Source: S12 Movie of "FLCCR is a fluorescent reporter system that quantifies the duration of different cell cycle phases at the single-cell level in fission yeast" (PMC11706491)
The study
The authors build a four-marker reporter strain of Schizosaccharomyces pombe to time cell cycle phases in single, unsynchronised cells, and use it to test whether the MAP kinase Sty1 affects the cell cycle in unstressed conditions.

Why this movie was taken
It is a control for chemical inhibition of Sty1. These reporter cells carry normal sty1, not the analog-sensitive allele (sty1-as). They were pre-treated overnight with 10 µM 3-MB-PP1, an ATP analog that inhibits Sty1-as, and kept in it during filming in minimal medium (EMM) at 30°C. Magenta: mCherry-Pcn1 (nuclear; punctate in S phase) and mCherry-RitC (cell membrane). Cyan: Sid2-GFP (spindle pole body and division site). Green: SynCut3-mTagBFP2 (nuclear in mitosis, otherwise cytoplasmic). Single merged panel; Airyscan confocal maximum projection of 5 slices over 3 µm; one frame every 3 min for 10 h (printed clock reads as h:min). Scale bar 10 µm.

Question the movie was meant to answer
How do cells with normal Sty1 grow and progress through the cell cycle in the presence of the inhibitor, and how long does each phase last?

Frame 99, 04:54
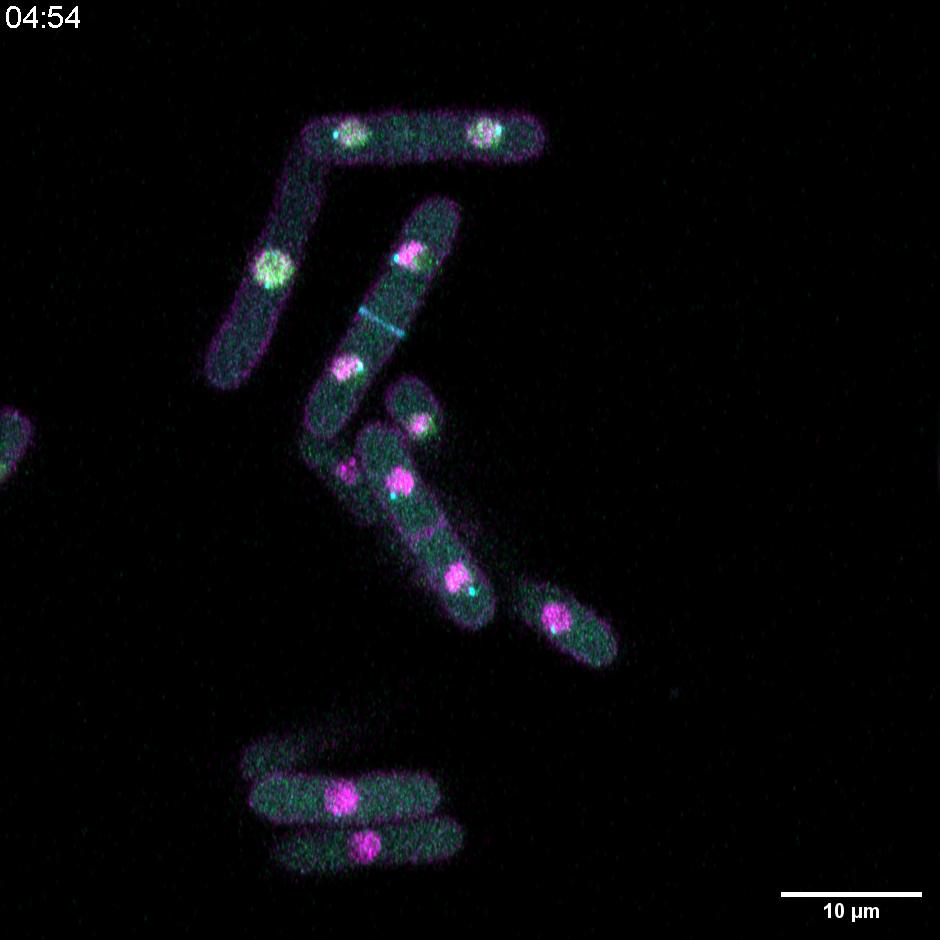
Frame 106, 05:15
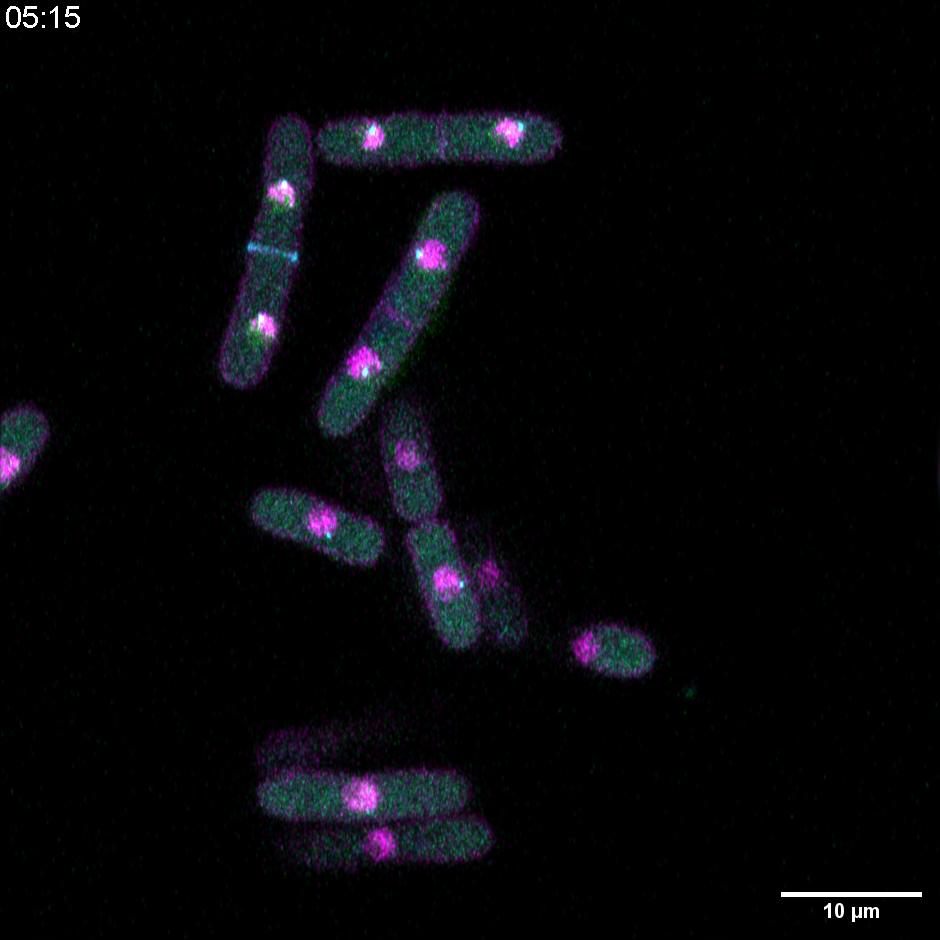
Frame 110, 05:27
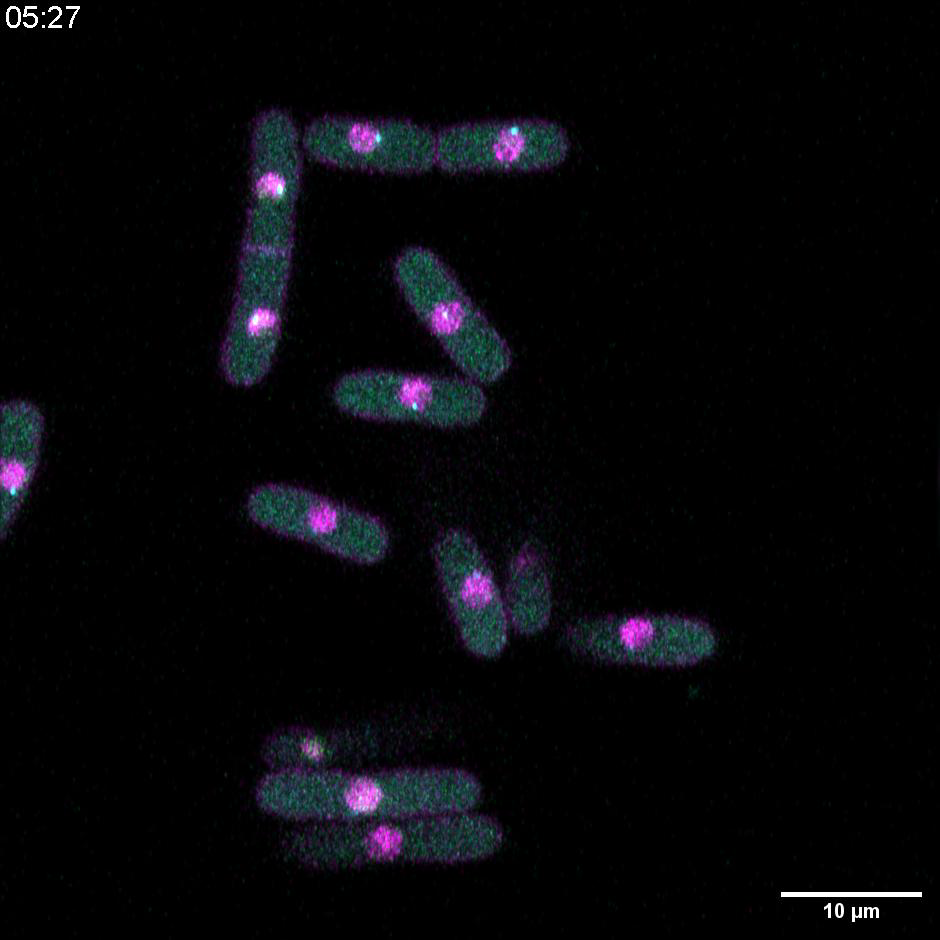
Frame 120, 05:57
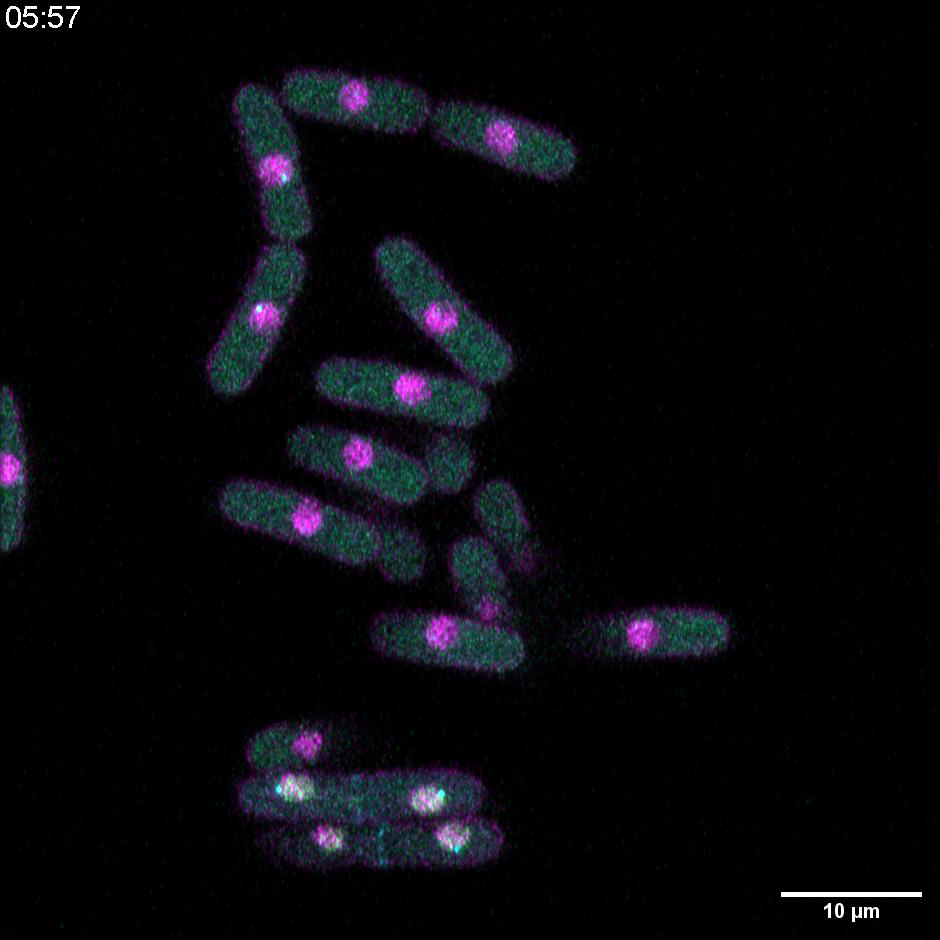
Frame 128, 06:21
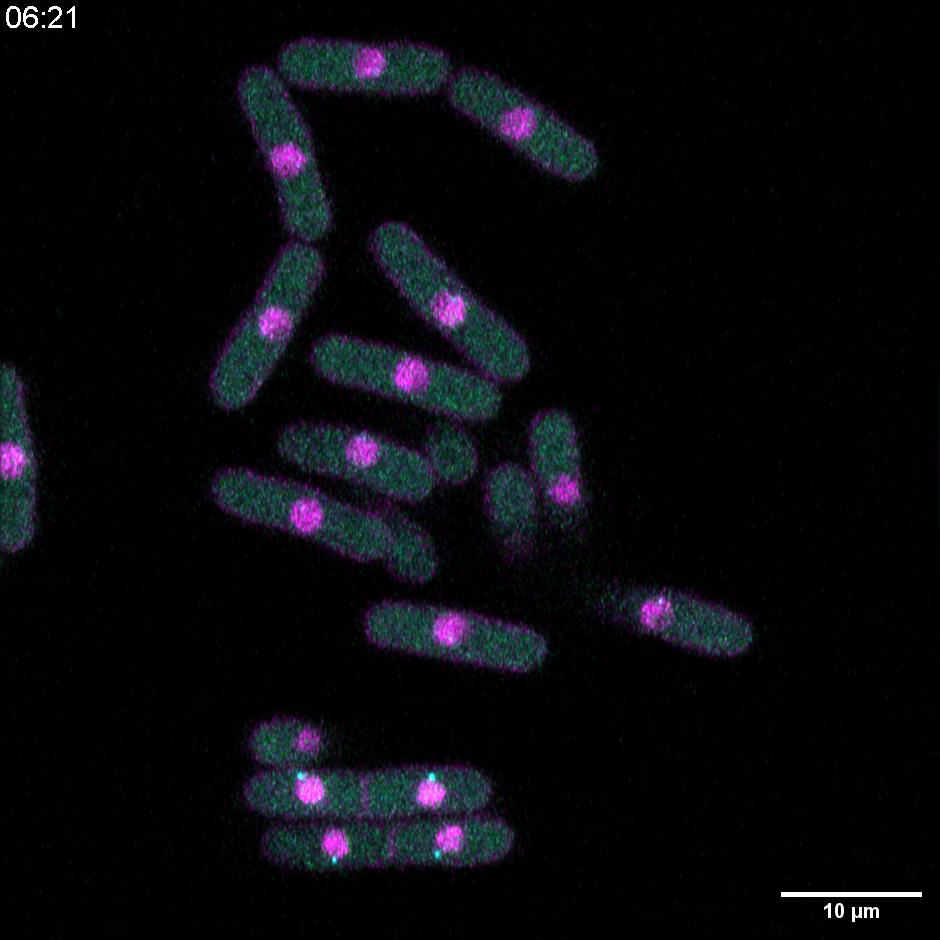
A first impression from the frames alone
Sisters of one mitosis re-enter division about an hour apart in two families, while a third pair stays within about 6 min. The notes stress near-synchronous sisters, but following neighbours across the sheets gives a different picture. The longest central cell (anaphase ~06:48) and the long central cell (anaphase ~08:00) are both daughters of the upper central cell, so they differ by about 70 min. One daughter of the earlier uppermost sister is mitotic at 06:51. Its apparent sister at the top edge shows mitotic SynCut3 only around 07:57-08:00 and a Sid2 band at ~08:15. The later uppermost sister's daughters divide within ~6 min of each other. Sisters share birth time, medium and drug, so this points to variable commitment inside single cells rather than a drug-wide effect. It also makes the median interval a blend of roughly 2 h and over 3 h cycles. Established: G2/M size control normally limits such spread. Inference: unequal birth size, unequal inheritance of a mitotic activator or inhibitor, or a stochastic Cdk1 switch.

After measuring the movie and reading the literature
Some yeast sisters divide over an hour apart
In drug-treated fission yeast with normal Sty1, two of six sister pairs entered their next division about 66 and 75 minutes apart; smaller gaps of up to 57 minutes occur without the drug, and divergence of sister division times is already described in print.

Tests that could not be completed come first. S-phase end could not be timed, so placing the delay in G2 is inferred. The drug question needs far more pairs than these movies give. No marker reports damage or mitotic regulators, so the cause is untested.

The first reader was right about the cells. The upper central cell's daughters separated at frames 106-107 and reached anaphase at frames 135 and 160, 75 min apart. The earlier uppermost sister's daughters did so at frame 140 and about 162, 66 min apart; the later one was pushed to the top edge but kept its identity, and its mitosis is visible there. The third pair differs by 6 min. With three more pairs (12, 15 and about 24 min, the last insecure), gaps over an hour are 2 of 6.

Length is the informative measurement. The central sisters elongate in parallel at 3.80 and 3.67 um/h from nearly equal size. The late one matches the early one's mitotic length about 11 min behind it, then keeps growing to at least 17.6 um, against about 14.7 um. Such overshoot appears in 4 of 4 discordant pairs with usable lengths, three of them without drug. The edge pair could not be tested. Against a tidy rule, two DMSO pairs dividing within 9 min of each other differed by roughly 2-4 um in length.

Discordance is not special to the drug. Ten overnight-DMSO pairs span 0-57 min, seven untreated pairs 0-42 min, and three pairs in another drug movie 0-39 min. The two gaps over 60 min are both in this movie: 2 of 9 drug pairs against 0 of 17 controls, p about 0.11; rank test for this movie alone, p = 0.17. A drug effect is neither shown nor excluded.

The paper plots this variability without pairing cells: cycle 174.6 +/- 21.8 min, G2 112 +/- 20.6 min (Fig 5B/D). S5 Fig shows no lineages. Independent draws would differ with an SD near 31 min, so these two pairs lie in the tail.

Nobs and Maerkl already plotted sister doubling times in fission yeast and described stochastic desynchronisation. Patterson and colleagues proposed size-dependent, probabilistic mitotic entry with noisy cyclin B, which would give overshoot.

The reader's "variable commitment inside single cells" is supported as a description. Birth size is a minor contributor in the pair measured, unequal inheritance is untestable, and "a blend of 2 h and over 3 h cycles" is better called one broad distribution. This is a real observation of known biology.

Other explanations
1. Lineage error or cropping (below 3%). Identity is continuous in both key pairs.
2. Unequal birth length (about 5% as main cause). For: the late sister of the central pair was about 0.4 um shorter. Against: explains 11 of 75 min; in the edge family lengths after birth were 9.7 v 9.7 um.
3. Slower growth of the late sister (about 3%). Against: similar slopes, overshoot in 4 of 4 measured discordant pairs.
4. The inhibitor widens sister differences (about 10%). For: the two largest gaps are here. Against: 42-57 min gaps without drug; S8, same genotype with drug, gave 0-3, 18 and 39 min (n=3); the paper's SD is 21.8 (drug) v 23.4 min (DMSO). Not excluded with these counts.
5. DNA or imaging damage, or crowding, delaying one sister (about 10%, may contribute). The late central cell tilted and was crowded. Against: growth went on, and both late cells completed nuclear division with a Sid2 signal at the division site. No damage marker, so untested.
6. Unequal inheritance of a mitotic regulator: untestable with these markers; a form of the best explanation.
(Probabilities overlap.)

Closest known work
PMC3977849 (opened, passages), Nobs and Maerkl 2014: nearest. Fig 7A plots S. pombe sister doubling times against each other; text says they correlate, that noise grows with longer cycles and that stochastic differences desynchronise lineages. Same: sisters diverge in one environment. Differs: microfluidics, no phase markers or inhibitor. Left as new: only this example with markers in 3-MB-PP1, and the length overshoot in 4 pairs.
PMC6488275 (opened, passages), Patterson 2019: size-dependent division probability with noisy Cdc13; predicts overshoot, no sister timing in the passages read.
PMC5478097 (opened, passages), Nakaoka and Wakamoto 2017: generation time not affected by protein-aggregate inheritance.
PMC8797179 (not opened; abstract opening): stochastic size model.

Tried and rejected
- Watershed segmentation merged touching cells; replaced by a cytoplasm threshold, which still fails for touching, tilted or mitotic cells.
- Automatic gaps of 156 and 198 min in DMSO were tracker errors; strips give about 15-21 and 9-12 min.
- Pcn1 texture was too noisy to time S phase, so the G2 test could not be completed; red images compared by eye.
- The cropped edge cell's mitotic length could not be measured, so overshoot is untested in that pair.
- Main-movie pair f33: inconsistent first lengths (8.8 v 10.7 um), not used for size arguments, although its later cell was longer at division.
- S8 gave only 3 usable pairs; many sisters leave focus or view, and movies end, so long gaps are under-counted everywhere.
- Not possible here: blind tracking of dozens of pairs, microfluidic data.

